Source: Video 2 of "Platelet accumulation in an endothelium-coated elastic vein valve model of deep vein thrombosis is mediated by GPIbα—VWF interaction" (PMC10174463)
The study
The authors build a microfluidic model of a human vein valve to study deep vein thrombosis. A PDMS channel holds PEGDA leaflets, and channel and leaflets are coated with human umbilical vein endothelial cells (HUVECs). Human blood is pulsed through at 37°C (0 to 120 mbar, 1 Hz) against a constant backflow.

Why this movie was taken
It tests leaflet flexibility, using a non-symmetrical valve with one flexible and one completely rigid leaflet; the caption does not say which is which. Platelets are unchallenged (no agonist or inhibitor), labelled with Calcein Red-Orange and returned to whole blood. The view is a single greyscale panel; bright signal is presumably labelled platelets and the dim outlines the channel and leaflets. The authors distinguish the luminal side of each leaflet from its sinus side (the pocket behind it); the tip belongs to both regions. The printed clock runs from 00:00 to 00:55 min in the usable frames. Scale bar 100 µm.

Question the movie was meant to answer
Do resting platelets attach to the leaflets, where and when, and does it differ between the flexible and the rigid leaflet?

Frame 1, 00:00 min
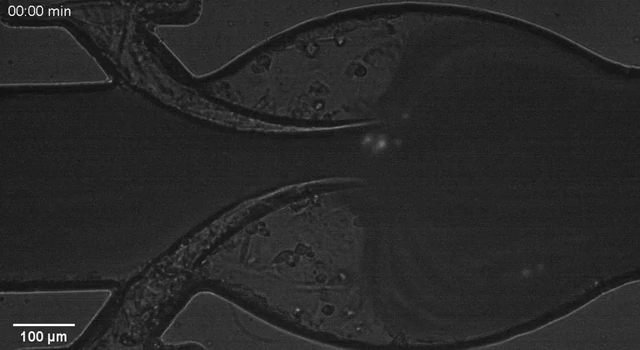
This chip rebuilds a vein valve: two PEGDA leaflets lined, like the channel, with HUVECs point downstream into a widened sinus. In a vein, forward flow parts the leaflets and backflow pushes them together, while blood behind them recirculates slowly. Healthy endothelium normally keeps resting platelets from sticking, partly through prostacyclin and nitric oxide. The experiment asks whether unchallenged platelets nevertheless attach, and whether a leaflet that cannot bend with each pulse, and so alters local shear and washout, collects more of them.

The valve is open now, with a gap of roughly 90 µm between the tips. Blood, dense with light-absorbing red cells, fills the inlet and orifice and most of the sinus, but has not filled the pockets behind the leaflets. These still hold clear fluid, through which cells, probably HUVECs, some of them rounded, remain visible on the surfaces. Curved streaks at the blood–fluid boundary suggest swirling and mixing, so exchange with the pockets lags behind the central jet.

Platelet signal is sparse: a small bright group lies in the orifice just beside the upper leaflet tip, with a few spots farther downstream. One frame cannot separate attached platelets from passing ones, and neither leaflet's luminal face carries a clear deposit. Which leaflet is flexible must await their movement.

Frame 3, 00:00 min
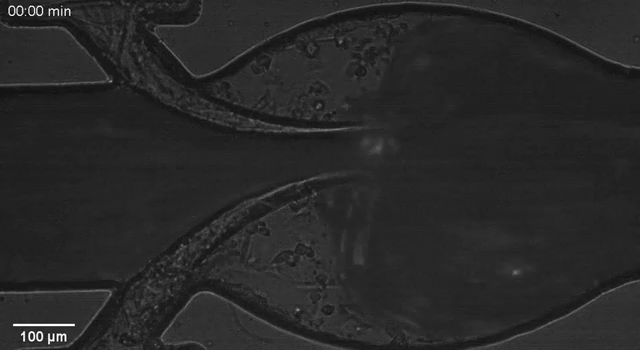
Blood is starting to exchange with the pockets behind the leaflets, so its platelets are reaching the sinus sides. Behind the lower leaflet the blood front has advanced a few tens of micrometres into the clear fluid. Bright streaks there run crosswise to the main channel and along that front, as expected of labelled platelets carried by recirculating flow and blurred by motion. Small dark bodies, probably red cells, have appeared at the edge of the upper pocket.

The bright group beside the upper leaflet tip has stayed put, shifting only several micrometres, roughly with the tip, while flowing platelets make streaks. This favours platelets held there, probably as a small aggregate tethered to the tip, although they could be on the channel floor or roof. They were already present at the start, so their capture was not seen.

The orifice has narrowed slightly as the lower tip rose about 10 µm and the upper tip moved less. That is too little to say which leaflet is flexible.

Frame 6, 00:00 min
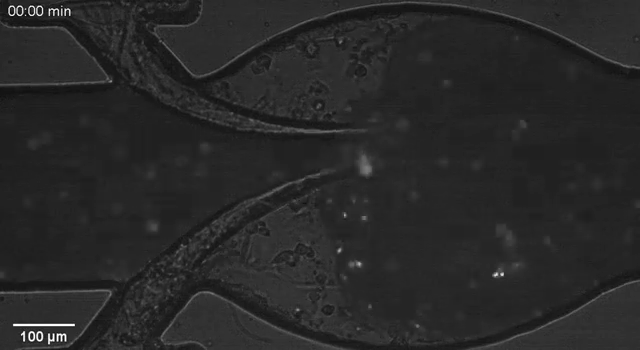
Forward flow has given way to slow backflow, and the leaflets are swinging toward closure, as a venous valve does when the constant downstream pressure outweighs the falling pulse. Platelets that were smeared into streaks now appear as separate points. Those that can be followed, in the inlet and in the sinus, creep upstream together by some tens of micrometres, so most are suspended in blood rather than attached. Behind the lower leaflet, points where the streaks ran drift toward that leaflet and its tip, bringing platelets close to its sinus side without visible capture.

The lower tip rises roughly 15 µm and the upper about 5 µm, hinting that the lower leaflet is the flexible one, but a full cycle is needed.

A compact bright cluster now sits just beyond the lower tip and rises with it, probably a tethered aggregate. The diffuse group nearer the upper leaflet shifts upstream and fades, so my earlier assignment of it to the upper tip is doubtful.

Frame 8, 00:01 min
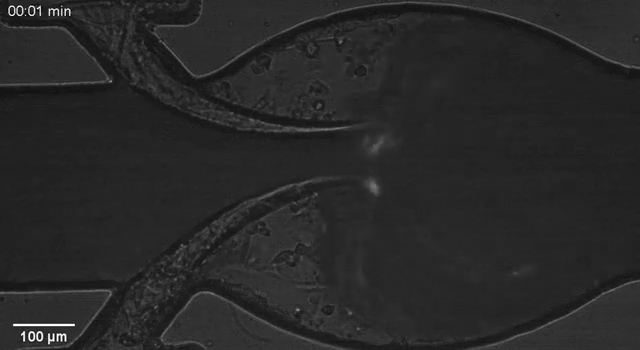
Forward flow has resumed and the orifice has widened again, completing one pulse in which backflow narrowed the valve but did not shut it. The lower leaflet bends back by roughly 20 µm at its tip, while the upper tip shifts only several micrometres, restoring a gap close to the starting width. This strengthens the case that the lower leaflet is the flexible one.

The compact platelet cluster rides with the lower tip and survives the returning jet, so it is probably anchored there. The looser group reappears beside the upper tip, which weakens my last doubt: it may be tethered there and have moved with backflow, though replacement by other platelets cannot be excluded. Both leaflets may therefore carry platelets at their tips.

Elsewhere, separate platelets blur and vanish as blood accelerates, and those behind the lower leaflet become crosswise streaks again, showing renewed recirculation. A bright spot farther downstream creeps about 25 µm along the channel, so it is not firmly attached. Neither luminal face shows a clear new deposit.

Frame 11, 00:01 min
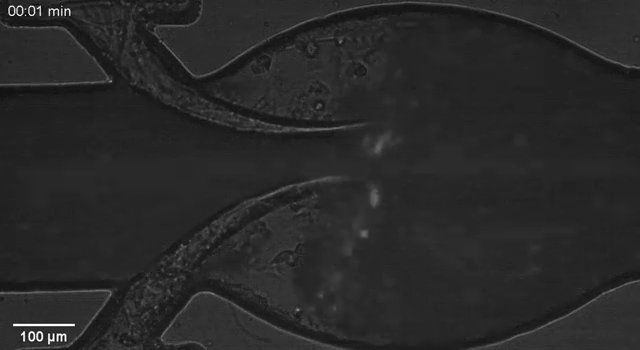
Blood is now washing into the pocket behind the lower leaflet, bringing platelets to its sinus side. The blood front there has advanced about 40–50 µm upstream, covering cells visible before. The upper pocket is only hazier, with patchy mixing at its edge, so it exchanges blood more slowly.

The lower-tip platelet cluster swings roughly 15 µm toward the sinus side early on and turns crosswise, then holds there although the leaflet barely moves. That fits an aggregate tethered at the tip and pushed round by recirculating blood. The upper group keeps its branched shape and position while platelets elsewhere move, so it is probably one attached aggregate rather than replacements passing through.

By the end, platelets behind the lower leaflet show as patches and points instead of streaks, suggesting that the flow is slowing. One bright point there holds still briefly, but its square shape suggests compression, so attachment cannot be claimed. The luminal faces remain without clear new deposits.

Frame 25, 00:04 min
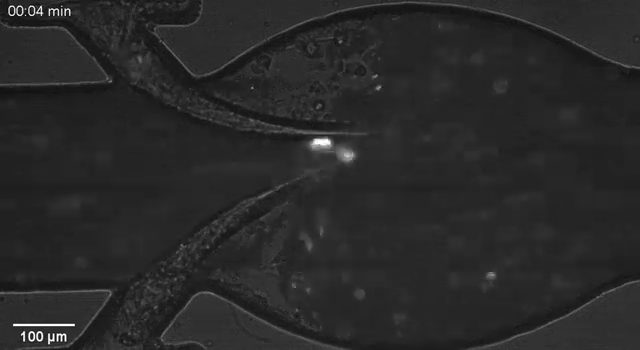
Platelet aggregates are becoming brighter and more solid beside both leaflet tips over about one pulse, without added agonist. The comparison is made with the valve open at comparable positions, so growth is likely, although no platelet's capture is resolved and a change of focus could add to the brightening. At the shear rates of a related valve chip, passing platelets are expected to join mainly through fibrinogen and activated GPIIb/IIIa (PMC7497694); von Willebrand factor on the endothelium could help hold them.

As backflow narrows the orifice again, the lower tip carries its aggregate up and upstream toward the upper leaflet. The upper aggregate flips roughly 70–80 µm upstream, under the luminal side of the upper leaflet, while that leaflet hardly moves. Since a similar group returned after the preceding closure, a long, flexible tether is more likely than firm adhesion to that face, and the movement alone does not show which leaflet holds it. The nearly touching aggregates may now obstruct the orifice.

Blood now fills most of the lower pocket, where more bright points recirculate; a few points have also reached the upper pocket's edge. The bright spot farther downstream rocks about 40 µm with the pulse and returns, so it may be tethered, not simply drifting as I implied.

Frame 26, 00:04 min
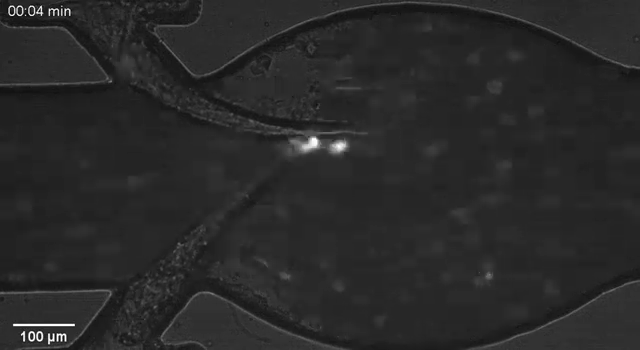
Backflow is completing closure, and the flexible lower leaflet does most of the work. Its outer half swings roughly 40 µm toward the upper leaflet, while the upper tip barely moves, making the upper leaflet the likely rigid one. The lower tip now reaches the upper platelet aggregate, so that aggregate probably sits in the contact line, where it could hinder sealing.

Both aggregates shift about 10–15 µm upstream without detaching; the lower one rises with its leaflet and now lies just beyond the upper one, under the rigid leaflet. Such close contact could let them bridge, but they remain distinct.

As the flexible leaflet lifts away, its pocket enlarges and probably draws blood in: blood replaces most of the clear fluid there, carrying platelets nearer the base. Blood also advances some 40–50 µm into the upper pocket. The bright spot downstream stays put while a neighbouring platelet signal drifts upstream, supporting attachment there.

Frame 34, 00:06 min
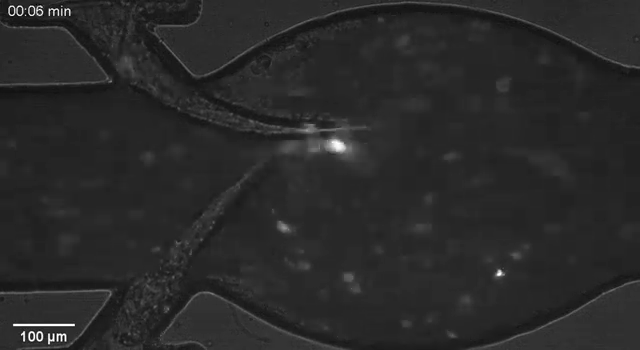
The flexible lower leaflet has gone through another opening and closing, and its tip now carries nearly all the bright platelet material. As the jet returned, both aggregates pulled away from the rigid leaflet and lined up beyond the flexible tip as a beaded, streaming chain, leaving some 50 µm of free orifice. This corrects my assignment of one aggregate to the upper tip: it has either bridged across at contact or was tethered to the flexible leaflet all along. Backflow then folded the chain back under the rigid leaflet, where one compact mass dominates. Its hazier neighbours may be out of focus, so neither growth nor loss is certain.

A few bright points lingered in both pockets, drifting only about 10–20 µm while the jet ran. They were probably platelets in slow recirculation, because they did not persist once closure brought blood further into the pockets. The downstream spot again rocked about 40 µm and returned, supporting a tether.

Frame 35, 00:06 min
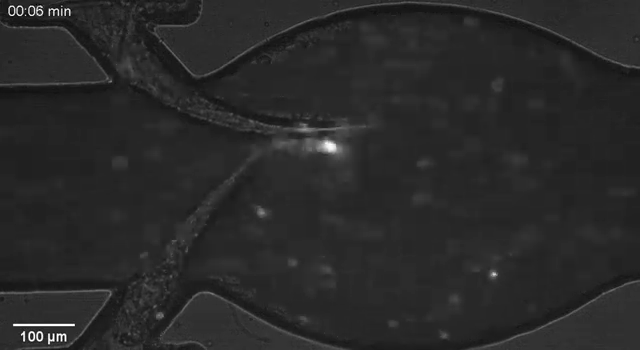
Backflow is still running within the same pulse, and it presses the flexible lower leaflet further toward closure: its outer half bends another 10–20 µm upstream, while the upper tip stays nearly still, as expected of a rigid leaflet. The main platelet aggregate and its hazier tail follow by only about 10 µm and remain folded along the luminal side of the upper leaflet, so the flexible tip probably still tethers them. A faint bright patch on the upper tip shifts with the aggregate, so it is more likely its scattered light than a separate deposit.

In the lower pocket, platelets or small aggregates drift 20–40 µm upstream. The brightest approaches the leaflet's sinus side, but none is seen captured. The downstream spot moves under 10 µm while mid-sinus platelets travel about 40 µm, again supporting a tether. Blood also covers more of the upper pocket, hiding rounded cells, so platelet delivery to the rigid leaflet's sinus side is increasing.

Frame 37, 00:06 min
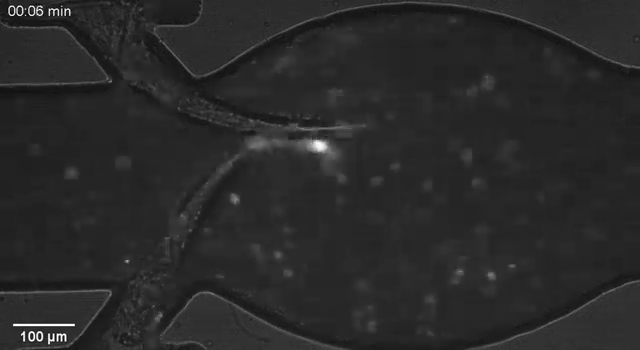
Backflow finishes shutting the valve. The flexible lower leaflet bows upstream, its outer half moving another 20–30 µm until its tip meets or nearly meets the rigid leaflet, then it almost stops. Platelets in the inlet still creep upstream but more slowly, so backflow is fading; some may still leak through.

The platelet aggregate follows about 10–15 µm and halts with the leaflet. It is now a strand running from the flexible tip to a dense distal mass, with a small tail hanging toward the lower pocket, the clearest evidence yet that this leaflet anchors it. The strand brightens at the tip after the leaflet has stopped, probably through packing or refocusing, as capture is not seen. The patch on the rigid tip has vanished, confirming no separate deposit there.

Blood now hides nearly all cells lining both pockets. Behind the flexible leaflet, a bright platelet or small aggregate travels roughly 50 µm toward the sinus side, slowing nearby without attaching. Slow flow lengthens platelet contact time there. The downstream spot holds still, again suggesting attachment.

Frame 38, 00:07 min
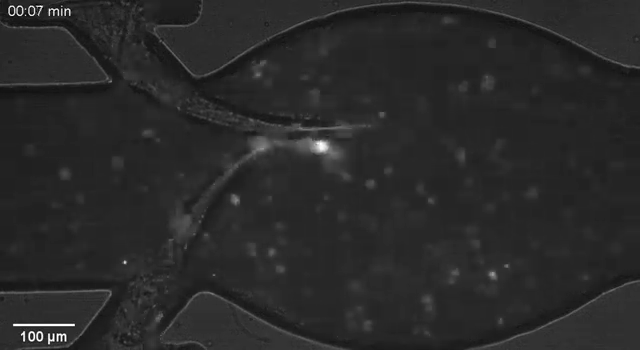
The valve stays shut and blood nearly stalls, so this is the resting part of the pulse, with little visible change at the tips. The flexible leaflet, its strand and the dense platelet mass hold position within a few micrometres and do not clearly brighten, so no growth is seen. Backflow has not fully stopped: platelets in the inlet and mid-sinus still creep roughly 10–20 µm upstream, consistent with a small leak past or around the closed tips.

Behind the rigid leaflet, a hazy platelet group seems to move some 40 µm deeper into the pocket and sharpens, though it stays clear of the leaflet. In the other pocket, the bright platelet or small aggregate has stopped about 50 µm short of the flexible leaflet while neighbours drift about 10 µm. It may sit in stagnant blood or on the floor or roof.

A diffuse patch brightens near the base of the flexible leaflet, on its inlet side. It is probably out-of-focus platelets; adhesion would require it to survive the next jet.

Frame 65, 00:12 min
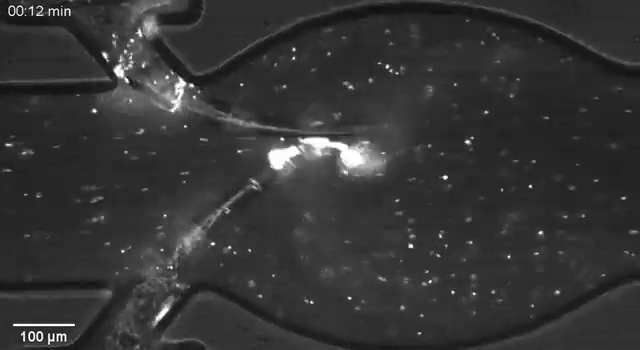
Platelets now form a large, solid deposit on the flexible leaflet's tip, without added agonist, but its growth was not recorded. At about 00:08 brightness, focus and all deposits change together in a single step and the pulse loses its rhythm, so two separate recordings have probably been joined with an unknown gap between them. Sharper, brighter imaging adds to the difference.

After this step the deposits change little for nearly two pulses. During forward flow, platelets line the flexible tip's luminal face and a mass some 50 µm wide trails beyond it. During closure, this material is pressed along the rigid leaflet. The distal mass separates visibly from the rest, swings and rejoins, so a stretchable link, perhaps fibrin or von Willebrand factor, may hold it. The strand I described earlier was probably partly the leaflet's outer edge, lined with platelets.

Bright deposits at both leaflet roots, most extensive on the rigid one, stay in place through the pulse, so platelets are probably attached there. The inlet-side patch on the rigid root leans with the flow. The diffuse patch near the flexible base persists with smaller points along that leaflet, now favouring adhesion. The rigid tip remains almost bare, so repeated bending or local flow, rather than rigidity, may favour tip capture.

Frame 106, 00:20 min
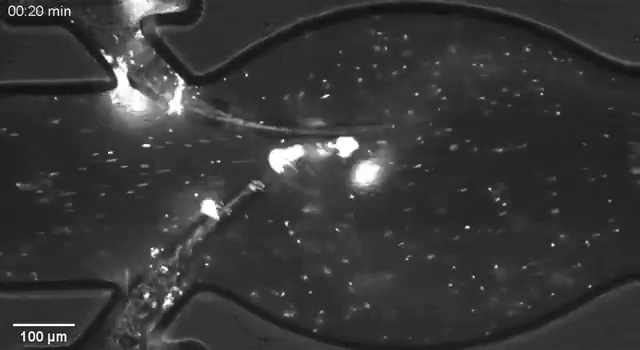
Platelet deposits are growing along both leaflets, in different places on each. On the rigid leaflet some growth is seen directly: over four pulses the inlet-side root patch brightens by about a third during closure. Then, near 00:18, the movie jumps again: that patch is suddenly a thick mass bulging some 50 µm into the channel, so most of its enlargement falls in a gap of unknown length. The mass changes shape with the pulse but stays anchored, so it is probably soft and loosely packed.

Across the same gap the flexible leaflet gains a compact luminal deposit about 35 by 25 µm, well short of its tip. It rides the leaflet through closure and opening, so it is attached, but whether it grew there or was captured whole was not recorded. Attached points have also multiplied toward that leaflet's root. One small point now stays fixed on the rigid leaflet's sinus face, probably an attached platelet.

At the flexible tip, the platelet layer keeps its proximal mass, while the distal ball, about 45 µm, now separates more widely, swings tens of micrometres as the valve reopens, and returns. An unseen tether, perhaps fibrin or von Willebrand factor, probably holds it; breakage could release an embolus. Activated platelets may be recruiting others through ADP and thromboxane. The rigid tip remains almost bare, so rigidity seems to shift where platelets settle, not prevent it.

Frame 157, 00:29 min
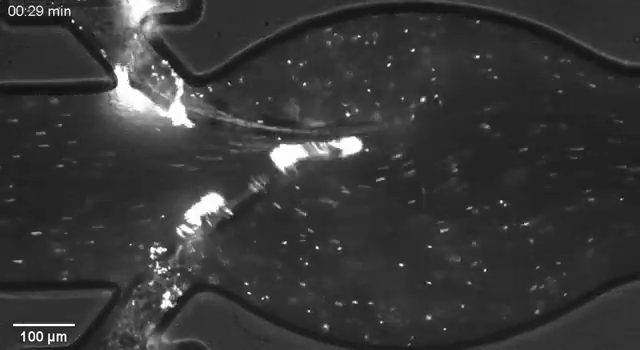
The flexible tip loses a large platelet aggregate while deposits elsewhere enlarge. For four more pulses the distal ball swings out with each jet and returns. At about 00:26 the movie jumps, and a free aggregate about 60 by 40 µm lies in the sinus behind the rigid leaflet. It was most probably the tip's ball: the flexible tip is smaller by about the aggregate's own projected area. The detachment fell in the unrecorded gap.

The free aggregate turned in place through a whole forward jet, showing how sinus recirculation can retain a clot. It drifted nearly 50 µm upstream during backflow; in the next jet it shot downstream along the sinus wall, an embolus.

The flexible leaflet's luminal deposit grew only slightly before the gap, from about 35 µm long, and measures about 100 µm after it, through capture of platelets, ready-made aggregates or both. At the tip, platelets now bridge the remaining masses and ride the leaflet, lining its outer luminal face and capping its end. Platelet cohesion, perhaps through fibrinogen and αIIbβ3 integrin, holds them.

On the rigid leaflet, the inlet-side root mass and its neighbour have enlarged. They merge only as each jet starts and bends the first onto the second; otherwise a narrow, hazy gap remains, so they have not clearly fused. The rigid tip remains almost bare.

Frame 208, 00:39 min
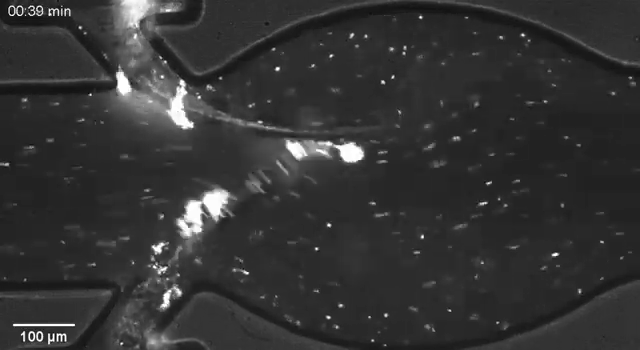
Platelet deposits are now shedding, and the loss from the rigid leaflet is seen. An aggregate the size of the departed embolus, probably the same one, returns with backflow at 00:30, drifts some 240 µm upstream and is swept out by the next jet, so the pulse can shuttle emboli back into the sinus. A smaller aggregate circles behind the rigid leaflet for more than one pulse without visible capture.

At 00:33 the jet stretches and tears a fragment about 25 µm long from the downstream root mass of the rigid leaflet. Backflow carries it about 25 µm back until it touches the mass again, where it probably rejoins.

Near 00:36 the movie jumps. The inlet-side root mass now leans upstream along the channel wall. As the valve reopens, the jet bends it downstream over its neighbour; one frame later most of it has gone. At the next closure only about a third returns, so much of it probably broke off as an embolus, though a fragment leaving was not resolved.

Across the same jump the flexible leaflet's luminal deposit keeps its extent of about 100 µm but has become two-lobed, and its tip layer has thinned. A compact ball about 40 µm long caps the tip and rides it through closure and reopening. A fainter bright line suggests platelets on the tip's sinus side too, unless it is a deeper leaflet edge.

The rigid tip remains almost bare; its single sinus-face point stays fixed.

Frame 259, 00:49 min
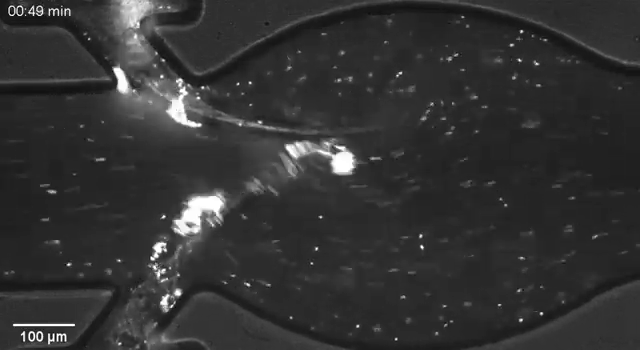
Platelet deposits on the flexible leaflet are largely holding their size, so capture and loss look roughly balanced within each stretch of recording. A further jump in the movie near 00:46 means the interval is not continuous. The luminal deposit stays about 90–100 µm long, its lobes joined into a rougher-edged mass that stays attached through each bend. The tip ball, still about 40 µm long, hangs toward the sinus during closure and trails beyond the tip during flow, so it is attached through a pliable hinge, probably of platelets and perhaps fibrin. Repeated swinging may fatigue that link, although no detachment is seen.

Right after the jump a free aggregate, roughly 45 by 30 µm, lies in the sinus on the flexible leaflet's side. It drifts about 40 µm upstream with the last of the backflow and is carried off by the next jet. Its source was not recorded; since the tip ball is still in place, it is not that one.

Sharp points below the luminal layer ride with the tip, now favouring platelets on its sinus side over a deeper leaflet edge.

On the rigid leaflet, the two root masses remain separate, the inlet-side one small and pivoting with the pulse. Besides the fixed point on its sinus face, a second point has appeared about 35 µm nearer the root, at the leaflet's luminal edge, probably a newly attached platelet. Its tip remains almost bare.

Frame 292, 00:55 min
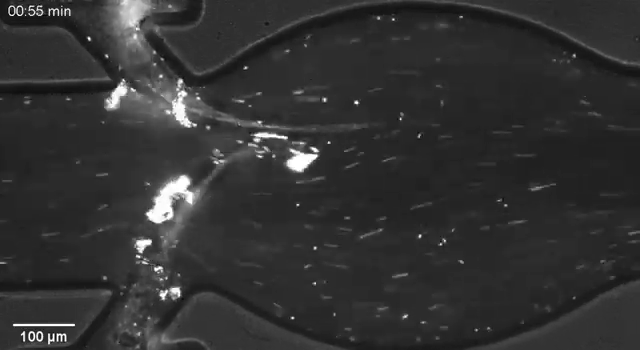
Platelet deposits have reached a short plateau: over four pulses of unbroken recording, the flexible leaflet's luminal mass (about 100 µm) and tip ball (about 40 µm) are nearly unchanged, so capture and loss still roughly balance.

As backflow closes the valve, the flexible leaflet carries its luminal mass roughly 60–70 µm and its tip ball about 100 µm upstream without shedding visible pieces. A beaded bridge of platelets links the ball to the tip layer at closure, supporting the pliable hinge. The tip layer comes within about 10–15 µm of the rigid leaflet, yet no platelets visibly transfer.

On the rigid leaflet, the inlet-side root mass leans with flow and recoils upstream, so it is attached at one end. The sinus-face point stays fixed. The point on the luminal edge stays for most of the interval, then is gone in the final moments, where the pulse skips and another recording probably begins; that platelet detached unseen or was covered.

Unchallenged platelets therefore attach to both leaflets by the end, mostly luminally: at the root of the rigid one, and from root to tip on the flexible one. How long this took cannot be read from a movie with gaps. Endothelial gaps, local shear or platelet activation during handling could each contribute; this label cannot distinguish them.

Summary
The valve works as a one-way gate: forward flow parts the leaflets, and backflow closes them mainly by bending the lower, flexible leaflet toward the nearly stationary, rigid upper one. At 00:00–00:07, blood replaces the clear fluid in both sinus pockets, faster behind the flexible leaflet. Small aggregates are in the orifice from the start, and by 00:06 platelets appear tethered to the flexible tip.

By 00:20, platelets coat the rigid leaflet's root and the flexible leaflet's luminal face and tip. By 00:26 a ball of about 60 by 40 µm has left the flexible tip; at 00:29 a jet sweeps it from the sinus. At 00:36–00:37 one jet removes most of the rigid leaflet's inlet-side root mass. By 00:55, the flexible leaflet carries a luminal mass about 100 µm long and a hinged 40 µm ball.

The movie is not continuous. Deposits jump and the pulse skips near 00:08, 00:18, 00:26, 00:36 and 00:46, and probably just before the end, so it probably joins recordings of about five pulses each. A pulse takes about ten frames here and in two companion movies (S1, S3) whose clocks run at other speeds, so the clock does not give the frame interval at 1 Hz. Most growth fell between recordings; rates are unsupported.

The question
Partly answered. Unchallenged platelets attach to both leaflets, because deposits survive repeated opening and closing. Attachment is mostly luminal: on the rigid leaflet around the root, with an almost bare tip (00:12–00:55); on the flexible leaflet from root to tip. One point stays on the rigid leaflet's sinus face from 00:18, and some platelets probably lie on the flexible tip's sinus side. The visible order is flexible tip (by 00:06), both roots (after the first jump), mid-leaflet mass (after the second). True onset and rate are not available.

In the companion movie of a symmetrical valve (S1), platelets line the outer luminal face and tip of both leaflets, so the bare rigid tip may reflect its stiffness. An earlier chip without endothelium instead collected platelets behind one leaflet of an asymmetrical valve, over about 20 min (PMC7497694). One valve cannot separate rigidity from leaflet position, endothelial coverage or local flow, nor show that platelets were still resting.

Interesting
1. The escaped ball returns with backflow at about 00:30, and is swept out again. Sinus recirculation may keep emboli near the valve. That the returning ball is the same one is probable, from size and path. Follow single balls without gaps, downstream as well.

2. The rigid leaflet's inlet-side root mass bends with each jet, then mostly disappears in one. The loss is seen; defocus is a less likely alternative, because later closures bring back only about a third. Record in three dimensions and count emboli with and without αIIbβ3 blockade.

3. The rigid tip stays bare despite near-contact with the platelet-covered flexible tip. Bending may activate endothelium, or contact may scrape the rigid tip; both are guesses. In the companion movie of resting platelets with the GPIb-directed peptide OS-1 (S6), leaflets stay nearly bare to 05:00, pointing to von Willebrand factor. Swap the leaflets, model shear, and stain von Willebrand factor and P-selectin.

